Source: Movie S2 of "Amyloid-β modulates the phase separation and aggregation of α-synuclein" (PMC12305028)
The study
The authors mix purified human α-synuclein (αSyn) with different amyloid-β (Aβ) variants in a test-tube system without cells, and use confocal microscopy to study phase separation (formation of liquid droplets, called condensates) and protein aggregation. In the general protocol, 100 µM αSyn in 50 mM Tris-HCl, pH 7.4, with 5% polyethylene glycol and Aβ is placed as a 10 µL drop on a glass-bottom dish and imaged immediately.

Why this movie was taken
It follows a single small region of an αSyn plus Aβ42 sample over time. It is one of two example movies of this kind. In the matching figure, αSyn is red (1% labelled with Alexa Fluor 647), Aβ42 is green, and yellow is described as thioflavin T (ThT), a dye that brightens on binding amyloid. Unsure: whether green here is labelled Aβ42 or ThT, since the methods say only unlabelled Aβ was used with ThT; overlapping red and green would also look yellow. Single panel, 132 by 132 pixels. The Aβ42 concentration, frame interval and scale of this movie are not stated.

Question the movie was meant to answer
Where and when do the signals appear relative to one another, and how do their shape, movement and brightness change over time?

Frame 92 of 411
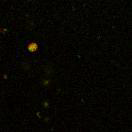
This is a cell-free mixture of two amyloid-forming proteins. αSyn is intrinsically disordered; in other work, crowding by polyethylene glycol promotes its demixing into protein-rich droplets, held together by weak, reversible contacts and rounded by surface tension. Aβ42 is short, hydrophobic and quick to aggregate, stacking into β-sheet fibrils that bind ThT. The experiment asks how these routes meet: whether Aβ42 joins αSyn condensates, seeds them or collects on their surface, and whether the resulting assemblies stay liquid or turn amyloid.

A compact assembly containing both αSyn and the Aβ42/ThT signal has just landed. Until now the field held only sparse specks, several fixed in place for tens of frames, and then clusters drifting through; the body comes into view at full size within about one interval. It was therefore made elsewhere and probably settled onto the glass, rather than growing here. The two signals overlap across a nearly round body, with slightly more Aβ42/ThT signal along one edge. The outline fits a condensate, but a compact aggregate could look similar at this resolution. Because the label assignment is unsure, the overlap could mean Aβ42 partitioning, ThT-positive amyloid, or both.

Much fainter specks lie apart from it, several dominated by the Aβ42/ThT signal with little detectable αSyn, though compression makes their composition uncertain. They are probably small Aβ42-rich clusters, one of them curved. The surrounding solution is dark, so any dispersed labelled protein is below detection here.

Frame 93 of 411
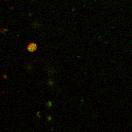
The assemblies fall into two groups by mobility, with no visible fusion or growth. Three small Aβ42/ThT-rich clusters below the large αSyn/Aβ42 body shift sideways together by a similar distance, roughly keeping their spacing. Meanwhile the curved cluster beside them and several other specks hold their place, which rules out stage drift. The stationary ones are probably stuck to the glass, while the moving ones are probably suspended. Their shared step fits local flow or loose linkage into one strand, since independent Brownian steps would rarely match, though one interval cannot settle this and identities are inferred from position.

The large body moves only slightly, the opposite way to the flow. It arrived only one frame earlier, so this probably shows it settling or catching on the glass rather than floating. It stays compact and round with both signals overlapping. The Aβ42/ThT-rich edge I noted earlier is weaker but lies on the same side; the difference is close to compression noise, so it is not evidence of a stable Aβ42 coat.

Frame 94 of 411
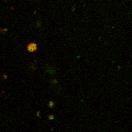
Local flow now explains the moving clusters better than the linked strand I suggested earlier. In the row of three below the large body, the uppermost Aβ42/ThT-rich cluster moves sideways two to three times as far as the lower two. Faint specks just above and below the large body, if position identifies them correctly, drift the same way by a similar or greater distance. The largest steps belong mostly to the blurriest specks, which probably lie above focus, where flow past the glass is faster.

The curved cluster and several sharper specks again hold still, consistent with attachment to the glass. The large αSyn/Aβ42 body also stays put despite the flow around it, which supports the idea that it has settled and stuck.

That body keeps its round outline and overlapping signals. Its mottling and the colour shifts in small clusters are within compression noise. No clusters visibly fuse, so neither liquid coalescence nor aggregate growth is demonstrated.

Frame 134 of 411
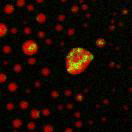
ΑSyn is now demixing on a large scale. Small, round αSyn droplets appear first on the left, then across most of the field, and enlarge in place without visible fusion, so they probably grow from dissolved protein. Several of the very earliest form on Aβ42/ThT specks already fixed to the glass, including the curved cluster, which ends at the edge of a droplet. In other work Aβ42 seeds provide a surface for αSyn condensation (PMC12519046). Most later droplets have no detectable cluster, so a visible one is not required; the lead of speck-bearing sites is modest. The left-to-right gradient may reflect uneven crowding or drying.

The first large body has gained αSyn around an off-centre Aβ42/ThT-rich core. It therefore now looks more like a compact aggregate wetted by αSyn than the uniform condensate I considered earlier.

An irregular Aβ42/ThT-rich aggregate drifts in, hovers as a narrow upright shape, and then within two intervals becomes a much larger angular αSyn/Aβ42 body at the same site. It is almost certainly one object toppling flat onto the glass. Its αSyn signal appears at the same step, too fast for condensation, so αSyn was probably already attached but out of focus. αSyn then fills out its straight side while the Aβ42/ThT network and pointed tip persist, suggesting a solid-like scaffold wetted by more fluid αSyn.

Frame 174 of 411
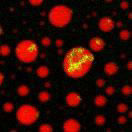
ΑSyn droplets now grow by two routes: continued uptake of dissolved αSyn and coalescence, which shows the liquid behaviour I could not establish earlier. The area they cover roughly doubles in this interval, and isolated droplets with no visible partner also enlarge, so fusion alone cannot explain the growth. The cored droplet on the left first absorbs its small lower neighbour, then the larger droplet above it, and rounds up. Below it, merging droplets form a teardrop that becomes spherical, and near the top two more combine. Surface tension drives this coarsening, although some merged droplets stay elongated for a while, probably because their edges stick to the glass. αSyn droplets also catch up on the far side, so the demixing gradient was mostly a difference in timing.

The Aβ42/ThT-rich material behaves differently. The left core keeps its shape and place while the αSyn around it recentres, leaving the core near the rim. In the large body, αSyn swells the outline towards round, yet the angular network persists and still distorts one corner. This strengthens the solid-scaffold interpretation. The clusters are probably anchored to the glass or held at the droplet interface; they do not visibly disperse into the αSyn liquid.

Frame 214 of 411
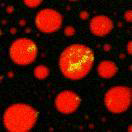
ΑSyn coarsening is now driven mainly by fusion, leaving fewer, larger droplets. Right of centre, three small droplets merge into an ellipse that soon becomes round, as expected when surface tension relaxes a liquid. Toward the end several more combine there, too quickly to pair every partner. The bottom-left droplets also pool into one large body.

The big scaffolded body gains a neighbour too: the cored droplet beside its pointed tip disappears as the body enlarges, so it probably delivered both αSyn and Aβ42/ThT material. αSyn now nearly rounds off the tip, while the diagonal strand persists inside. The upper network looks fainter, but a focus change, bleaching or brighter αSyn could explain this, so dissolution is not shown.

Small Aβ42/ThT tags barely move while αSyn droplets recentre leftward around them. One pulls its droplet's rim into a point, strengthening the idea that these clusters are glass-anchored and pin the liquid edge.

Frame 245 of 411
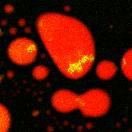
ΑSyn liquid is now coarsening in bursts. A large αSyn body advances from the far right and engulfs the upper-right droplet, then opens a neck to the scaffolded body; one interval later the two form a smooth oval. Only after that does the upper-left droplet join, within a single interval, leaving one ovoid that has yet to round up.

Aβ42/ThT-rich material responds according to its attachment. The diagonal strand stays put as αSyn reorganises around it, whereas the upper network, which persisted until the merger, disappears with it, more likely displaced or out of focus than dissolved. The bottom-left droplet snaps off its tag, leaving it in place with little αSyn: direct support for anchoring and pinning. But not all tags are anchored: a speck wandered within the upper-right droplet, and another travels leftward with its droplet to the neck of the lower fusing pair.

In the strip vacated by the lower-left droplets, tiny new αSyn droplets brighten, so the solution still supplies protein for condensation.

Diffuse Aβ42/ThT signal also rises in the left-hand droplets, but much less on the right, arguing against a uniform gain change. It could mean Aβ42 uptake, ThT partitioning or early amyloid.

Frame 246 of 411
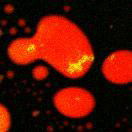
ΑSyn liquid keeps coarsening, with three mergers at different stages. The lower dumbbell relaxes to a smooth ellipse within this one interval, so surface tension still overcomes viscosity quickly. The large body has opened a broad neck to the cored droplet on its left, drawing αSyn from its upper end while the droplet's far edge stays put. On the right, the small droplet probably joined the body at the field edge, whose front now occupies much of its place; the contact itself was missed.

The left core and diagonal strand hold position despite the αSyn flow, fitting anchored solids. The αSyn rim now forms a slight corner at the strand's outer end, suggesting pinning. By contrast, the speck on the right-hand body probably moved inward with its advancing edge.

Diffuse Aβ42/ThT signal remains higher in the left lobe than in the large body despite their open connection. Their contents have therefore not yet fully mixed, though this does not distinguish Aβ42 from ThT or early amyloid.

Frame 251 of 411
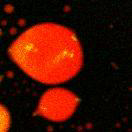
ΑSyn liquid is pooling into two main droplets. The cored droplet's neck fills first and the small droplet below it disappears, probably absorbed; the right-hand droplet then drifts in, fuses and is drawn into one rounder body. That body's trailing edge catches on a faint speck, tapers, then detaches and leaves it behind, again showing pinning. The left tip stays pointed, so it is probably pinned too.

The diagonal strand holds through fusion but then shifts leftward as the body rounds, so my glass-anchored reading was too strong: it was at least partly releasable. Its lower part fades, more likely from tilting or lifting out of focus than dissolving. The right-hand droplet's speck rides along the αSyn rim, suggesting it is held at the interface.

The lower droplet becomes round, then drifts left past a stationary speck and rewets the abandoned tag, stretching into a lemon between two probable anchors. Diffuse Aβ42/ThT signal stays highest at the left tip, so mixing remains incomplete despite rapid fusion.

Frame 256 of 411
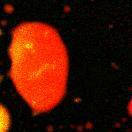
ΑSyn liquid has now pooled into one body. The upper and lower droplets first close their gap, a broad neck opens within one interval, and surface tension smooths it into an ovoid within about three more. Meanwhile the body spreads leftward and takes up at least two, probably three, small αSyn droplets.

Anchors again decide where the edge can move. The retracting αSyn thins to a strand at the lower-right tag, then snaps off and leaves the tag behind, while the lower-left tag still holds a point. The wavy left margin is probably caught on stuck material, including a site where a small droplet joined.

The left core stays put, but the diagonal strand drifts down and left intact, as expected of a solid carried by flow. The rim speck now lies inside the outline, so my interface-held reading is weakened, unless it sits on the droplet's curved surface.

Diffuse Aβ42/ThT signal remains strongest around the left core: rapid fusion still outpaces mixing, or the core region maintains the gradient.

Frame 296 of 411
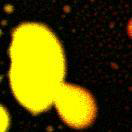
The αSyn condensates are probably turning from liquid into amyloid gel. The large body stops rounding at the outset: its length stays about 1.6 times its width, although a body of similar size had rounded almost fully within four frames. At that point its diffuse Aβ42/ThT signal is still low over most of the interior, so stiffening or edge pinning begins before most of the rise. The signal then climbs around the left core and strand and sweeps rightward until it saturates, hiding both. The gradient sharpened with little change in outline, so local conversion explains it better than the slow mixing I favoured. If this is ThT, fibrils probably template further growth; continued Aβ42 uptake remains possible.

A round αSyn droplet from the right, low in Aβ42/ThT, takes up small droplets or displaces them, covers the abandoned tag and fuses with the body. The neck widens for about four frames, then stops: the pair remains a dumbbell, where earlier pairs rounded within a few frames. That suggests hardening, though the tag may pin the droplet. Aβ42/ThT signal then spreads through it from the neck, as seeding or transfer would predict. Separate left-hand droplets also brighten, so contact is not required, while the right-edge droplet lags, arguing against a uniform gain change.

In the area swept clear on the right, many tiny αSyn-rich droplets condense and stay fixed, so the solution still supplies protein.

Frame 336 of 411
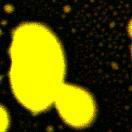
The αSyn assemblies have probably set, while the rise in Aβ42/ThT signal continues and reaches the droplets that lagged. The fused pair keeps its open neck, notch and lower point throughout, whereas earlier liquid pairs rounded within a few frames. This strengthens the case for hardening, although pinning by the tag could still contribute.

In the smaller lobe, Aβ42/ThT signal reaches the far rim early in the interval, after which saturation hides any further change. The right-edge αSyn droplet then gains signal steadily, as do isolated small droplets that stay fixed in place. A second αSyn-rich edge appears below it, and its balance also shifts toward Aβ42/ThT. Since none of these visibly touches the large body, my neck-seeding explanation is weakened: a left-to-right front of soluble Aβ42, local nucleation or progressive drying could explain both. αSyn signal persists, so Aβ42/ThT is being added rather than replacing it; ThT-positive amyloid remains likely but unproven.

The tiny assemblies that condensed on the right brighten markedly but hardly increase in number, so growth at existing sites has replaced the appearance of new ones. They are probably surface-bound; compression blurs them and makes their composition uncertain.

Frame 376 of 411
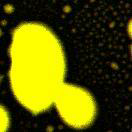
The αSyn assemblies now look arrested in shape, while their composition still drifts slowly toward Aβ42/ThT. The fused pair keeps its neck, notch and pinned lower point throughout, so surface tension no longer visibly reshapes it. This extends the case for a gel or solid, although wetting and pinning at the glass could still help hold the outline.

With the interior saturated, the unsaturated parts carry the information. The smaller lobe loses its αSyn-dominated fringe, and the upper isolated droplets and the right-edge droplet gradually shift toward Aβ42/ThT without moving. Their αSyn signal holds steady or rises slightly meanwhile, so αSyn bleaching does not explain the shift; continued amyloid formation or Aβ42 uptake would.

The tiny specks on the right become somewhat clearer while staying in place, and none visibly fuses. They are probably surface-bound assemblies still gaining protein or dye. They are sparse beside the large body, perhaps because it depletes nearby dissolved protein, though its glare and compression could hide faint ones.

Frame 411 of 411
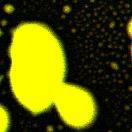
The αSyn/Aβ42 assemblies end the movie arrested in shape. The fused pair keeps its neck, notch and lower point, and no droplets merge or relax. That persistence fits a gel or amyloid-rich solid, although pinning at the glass remains an alternative and no mechanical test is shown.

Composition still changes, but more slowly. In the isolated upper droplets and the right-edge droplet, Aβ42/ThT signal keeps rising at roughly half to two-thirds of its previous rate, small but consistent across all three. Conversion or uptake is therefore slowing rather than finished, while saturation hides the large interior. αSyn signal now dips slightly along the large body's rim and in the upper droplets, so αSyn bleaching may add to the shift here.

The tiny assemblies on the right stay in place, keep their number and still brighten slightly. In a freely exchanging liquid with no fresh supply, they should slowly lose protein to larger droplets. Their slow gain suggests protein or dye is still being added, with surface attachment or slow exchange preventing coarsening. The sparse zone beside the large body does not visibly widen, so any depletion there probably arose earlier.

Overall, αSyn demixed and fused as a liquid around pre-existing Aβ42/ThT clusters; stalled relaxation and most of the diffuse Aβ42/ThT rise came later, consistent with liquid-to-amyloid maturation, though the uncertain label leaves Aβ42 uptake possible.

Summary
ΑSyn demixes into liquid droplets around Aβ42/ThT-rich clusters, and the droplets later gain diffuse Aβ42/ThT signal and stop relaxing. The frame interval is not stated, so times are frame numbers. At first only sparse Aβ42/ThT specks are visible; a mixed αSyn/Aβ42 body lands at 92 and a larger one topples onto the glass at about 108. By 134, αSyn droplets have grown across the field. Several of the earliest sit on clusters, but most have none. From 134 to 256, droplets grow by uptake of dissolved αSyn and by fusion and rounding. The clusters stay distinct: some pin droplet edges, and others are carried by flow. Diffuse Aβ42/ThT signal rises in left-hand droplets by 245, then saturates most of the large body by 296. That body stops rounding at about 256, early in the rise. A droplet that fuses with it at 276 remains a dumbbell to 411, as isolated droplets and specks also shift toward Aβ42/ThT. Liquid-to-amyloid maturation is the likeliest reading; Aβ42 uptake and pinning at the glass remain alternatives.

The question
The movie answers the question partly. Order and location are clear: compact Aβ42/ThT clusters come first, αSyn droplets follow (from about 95, field-wide by 134), and diffuse Aβ42/ThT signal fills the droplets last (from about 245, mostly saturated by 296). The two signals first overlap in compact bodies and later throughout the droplets. Shape and movement are also clear: droplets fuse and round up to about 252, whereas the body formed at 253 stops relaxing at 256 and the pair joined at 276 stops at about 280. What the brightness rise means is not settled, because saturation hides the interior and no recovery or mechanical test is shown. ThT is the likelier label: a related protocol used only unlabelled Aβ with ThT (PMC12395293). In companion Movie S1 the solution itself gives Aβ-channel signal before demixing, as labelled Aβ42 would, and its droplets show no saturating late rise; its display settings and labels are not stated. αSyn condensates without Aβ also become ThT-positive in other work (PMC9992821), so the rise need not be Aβ42 amyloid. Absolute rates cannot be given.

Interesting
First, pre-existing clusters did not quickly convert the αSyn around them: a core and a strand sat in αSyn liquid from 134 to about 245 before the diffuse signal rose strongly, and the bottom-left droplet, with no large visible core, rose at least as early. They may be poor seeds, or conversion may have a lag. In related work Aβ40 fibril seeds hardly changed αSyn condensate aggregation (PMC12395293), whereas αSyn seeds sped it up (PMC9992821). Confidence is moderate. Adding defined Aβ42 fibril seeds and imaging separately labelled Aβ42 and ThT would test this.

Second, the rise progressed from left to right and reached droplets with no visible contact. Companion Movie S3 shows the same order in separate droplets, although it may come from the same recording. Soluble Aβ42, local nucleation or drying could cause this. The pattern is fairly certain; the cause is not. Sealed chambers and wider fields would test drying, and controlled Aβ42 gradients would test diffusion.

Third, tiny droplets condensed on the right after fusion swept that area clear, from about 250 to 296, then kept brightening without changing much in number. Protein or dye was therefore still being added late, with surface attachment or slow exchange preventing coarsening. Confidence is moderate for their appearance and low for their composition, because compression blurs them. Passivated glass and photobleaching recovery would help.

